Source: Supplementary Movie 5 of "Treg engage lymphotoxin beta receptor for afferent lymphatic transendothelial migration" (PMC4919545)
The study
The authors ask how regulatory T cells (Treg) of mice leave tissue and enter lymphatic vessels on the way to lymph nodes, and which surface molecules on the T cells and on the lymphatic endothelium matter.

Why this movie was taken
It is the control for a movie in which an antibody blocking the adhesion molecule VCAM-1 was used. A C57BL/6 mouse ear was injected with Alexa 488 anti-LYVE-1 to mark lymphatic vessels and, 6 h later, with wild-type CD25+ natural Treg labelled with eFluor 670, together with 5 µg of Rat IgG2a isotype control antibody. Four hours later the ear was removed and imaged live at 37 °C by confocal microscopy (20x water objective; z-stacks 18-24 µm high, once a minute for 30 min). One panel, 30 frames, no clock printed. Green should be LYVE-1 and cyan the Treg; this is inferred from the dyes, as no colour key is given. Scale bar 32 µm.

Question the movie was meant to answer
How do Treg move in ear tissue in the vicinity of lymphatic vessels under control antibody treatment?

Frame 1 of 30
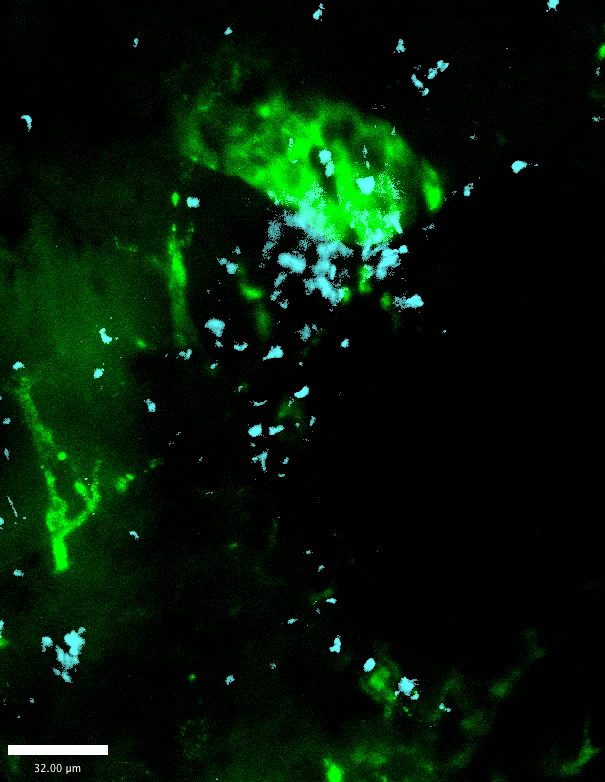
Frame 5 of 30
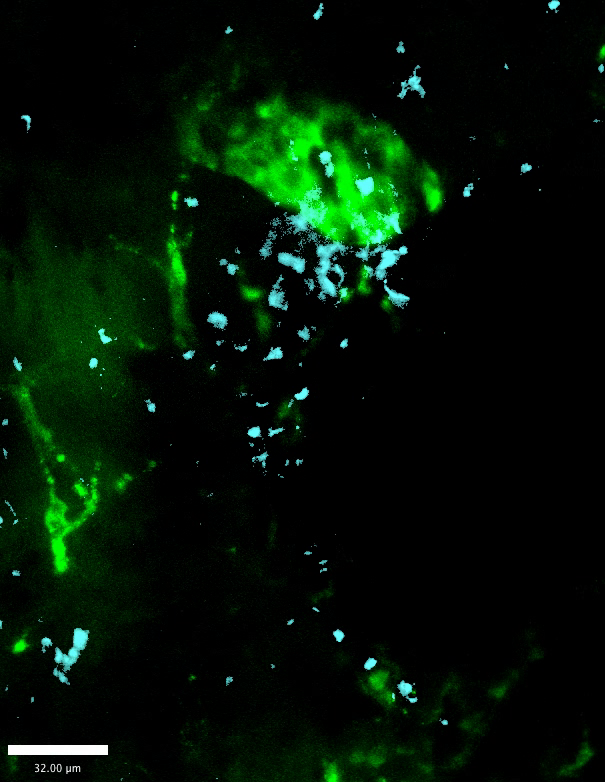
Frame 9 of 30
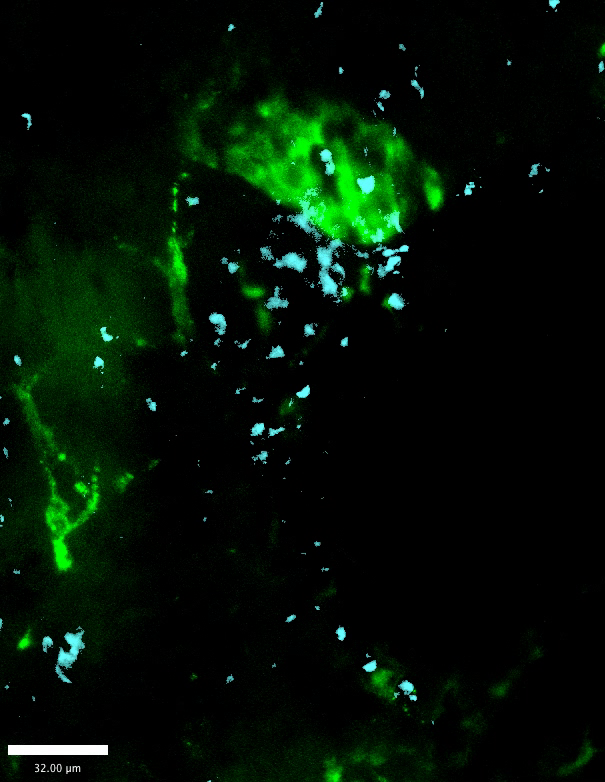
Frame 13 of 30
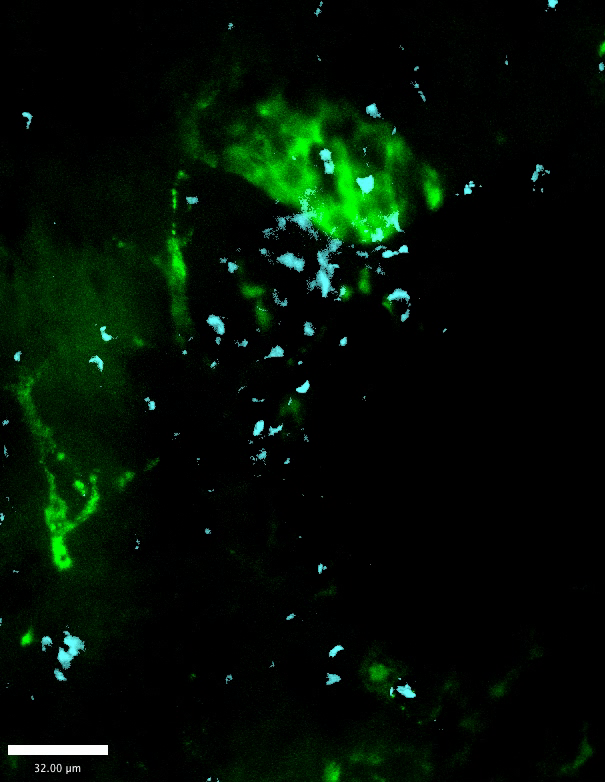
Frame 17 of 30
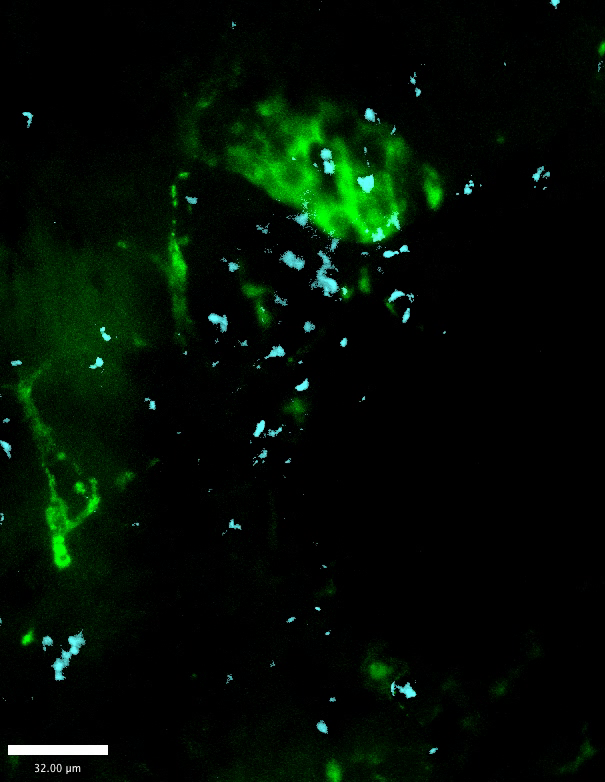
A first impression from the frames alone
Treg repeatedly return to one small LYVE-1-positive patch and wrap around a dark round space beside it. In the frames, Treg signal touches the patch around frame 4, withdraws toward neighbours in frames 6-8, and is back at frame 9. From frames 12-18 it forms an arc or two bodies enclosing a roughly cell-sized dark space with the LYVE-1 patch on one side. It then collapses into one body that leaves toward the vessel by about frame 24. Repeated returns and a curved wrap are more than a passing touch. Inference: the patch, or an unlabelled cell next to it, may be a partner that Treg scan, for example a LYVE-1-positive macrophage or dendritic cell. A matrix obstacle that forces cells round it is the main alternative. Whether one or two Treg take part is unresolved.

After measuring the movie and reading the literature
Two T cells curve around a small gap
In one control movie, two regulatory T cells once curve around a small gap beside a LYVE-1-stained patch for about seven minutes; a faint, still object in the T-cell dye channel sat there just before, so the gap may not be an empty or unlabelled cell, and the visits are no more frequent than at other busy places in the crowd.

Against the reading first. This is one event, picked after the fact. The returns are not unusual: of 17 separate windows with matched Treg occupancy, four have as many arrivals and four as much turnover as the patch window. The idea that the dark space is filled by a faint body is only partly supported: deep inside the gap, Treg-channel pixels occur in 2 of 7 ring frames, and the speckle there (1.45%) is close to that round other bodies (0.96%).

What is seen is real. A Treg body lies by the LYVE-1 patch in frames 1-5, none does in frames 6-7, one is back in frame 9, and in frames 12-18 an arc and a second body enclose a gap 4-5 µm wide with the patch on the open side. Drift is small and no frames repeat. The first reader left open whether one or two Treg take part: there are two, about 40 pixels apart in frame 11, before the upper becomes the arc. Two bodies leave in frames 24-26.

The Treg channel was exported with a hard lower cut-off, so faint signal becomes black. In frames 6, 7 and 8, with no bright Treg on the spot, a stippled, still object in the Treg channel sits where the gap will be. Only 1.6% of comparable discs hold as much, at 13 sites in the field. It fades as the movie bleaches, as most of the other faint sites do. So the space cannot be assumed to be an unlabelled cell; about even odds, it holds this faint body. What the body is, its depth, and whether it makes the Treg bend are untested and cannot be tested with clipped projections.

A LYVE-1-positive macrophage or dendritic partner is not excluded. The patch ranks first of 15 small LYVE-1 patches in arrivals, five against at most four, but shares its turnover with another patch, and no myeloid marker exists.

In three other movies of usable scale, 0 of the 8 sites I inspected showed Treg arriving, ringing and leaving; many detector sites were not inspected. The paper uses this movie only for pooled distance and speed in Fig. 8l; Fig. 3 and the supplementary text add nothing on this. The nearest opened paper shows skin Treg migrating in clusters and round hair follicles; what is left is a single small-scale instance with an unknown partner. Unclipped z-stacks of the Treg channel would decide what fills the gap.

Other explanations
1. Chance shape with nothing in the gap (about 20%). For: 1 event; empty gap core in 5 of 7 ring frames; at (398-402,303) 12% of equally occupied pixels have as many arrivals (3) and 6.9% as many turnovers; of 17 distinct occupancy-matched windows 4 reach 5 arrivals and 4 reach 13 turnovers, the patch window's values. Against: it holds 7 frames in sparse tissue and is the lowest-density persistent site found in this movie.
2. LYVE-1-positive macrophage or dendritic cell, or an unlabelled cell in the gap, scanned by Treg (about 15%). For: the patch ranks first of 15 small LYVE-1 patches in arrivals (5; others 0-4); at the patch pixel itself 4 arrivals are in the top 1.5%, though chosen after the fact; LYVE-1 can label macrophages (established knowledge); mostly dark gap core. Against: turnover 12 is equalled by one other patch (12) and approached by another (10); no myeloid marker.
3. Matrix or other unlabelled obstacle (about 10%): fits the shape and dark core; nothing else tests it.
4. Clipped or out-of-plane part of the same Treg (about 15%, overlaps the best explanation): clipping, 3-µm slices. Against: frame 11 shows two bodies 40 px apart.
Patch tilt (about 10 to 30 degrees) and narrowing in frames 14-20 would fit pushing, but its mean falls from 85 to about 50 at a fixed cut-off and cyan overlaps it, so this is not decisive.

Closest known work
PMC8143438 (opened, passages) is nearest: Treg in inflamed mouse skin migrate within clusters and sometimes wholly round hair follicles; same: confined motion round a structure; differs: endogenous Treg, follicle scale. PMC9564058 (opened, passages): Treg contact sessile mast cells in ear dermis, longer during anaphylaxis; differs: labelled partner, quantified. PMC6440485 (opened, one passage): T cells and dendritic cells within afferent lymphatics. PMC2726439 (abstract only): Treg and naive helper T cells interact differently with dendritic cells. Left as new: one instance at single-cell scale, partner unknown.

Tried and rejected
Drift and repeated frames: excluded. Arrivals and turnover against matched occupancy: patch not exceptional. Ring detector over four movies: fires too often to be informative. Inside-outside speckle ratio of 7.5 as proof that the gap holds a faint body: withdrawn, because the rate around other bodies is 0.96% against 1.45% inside. Patch deformation: not decisive. Movies 1 and 2: resolution too low.

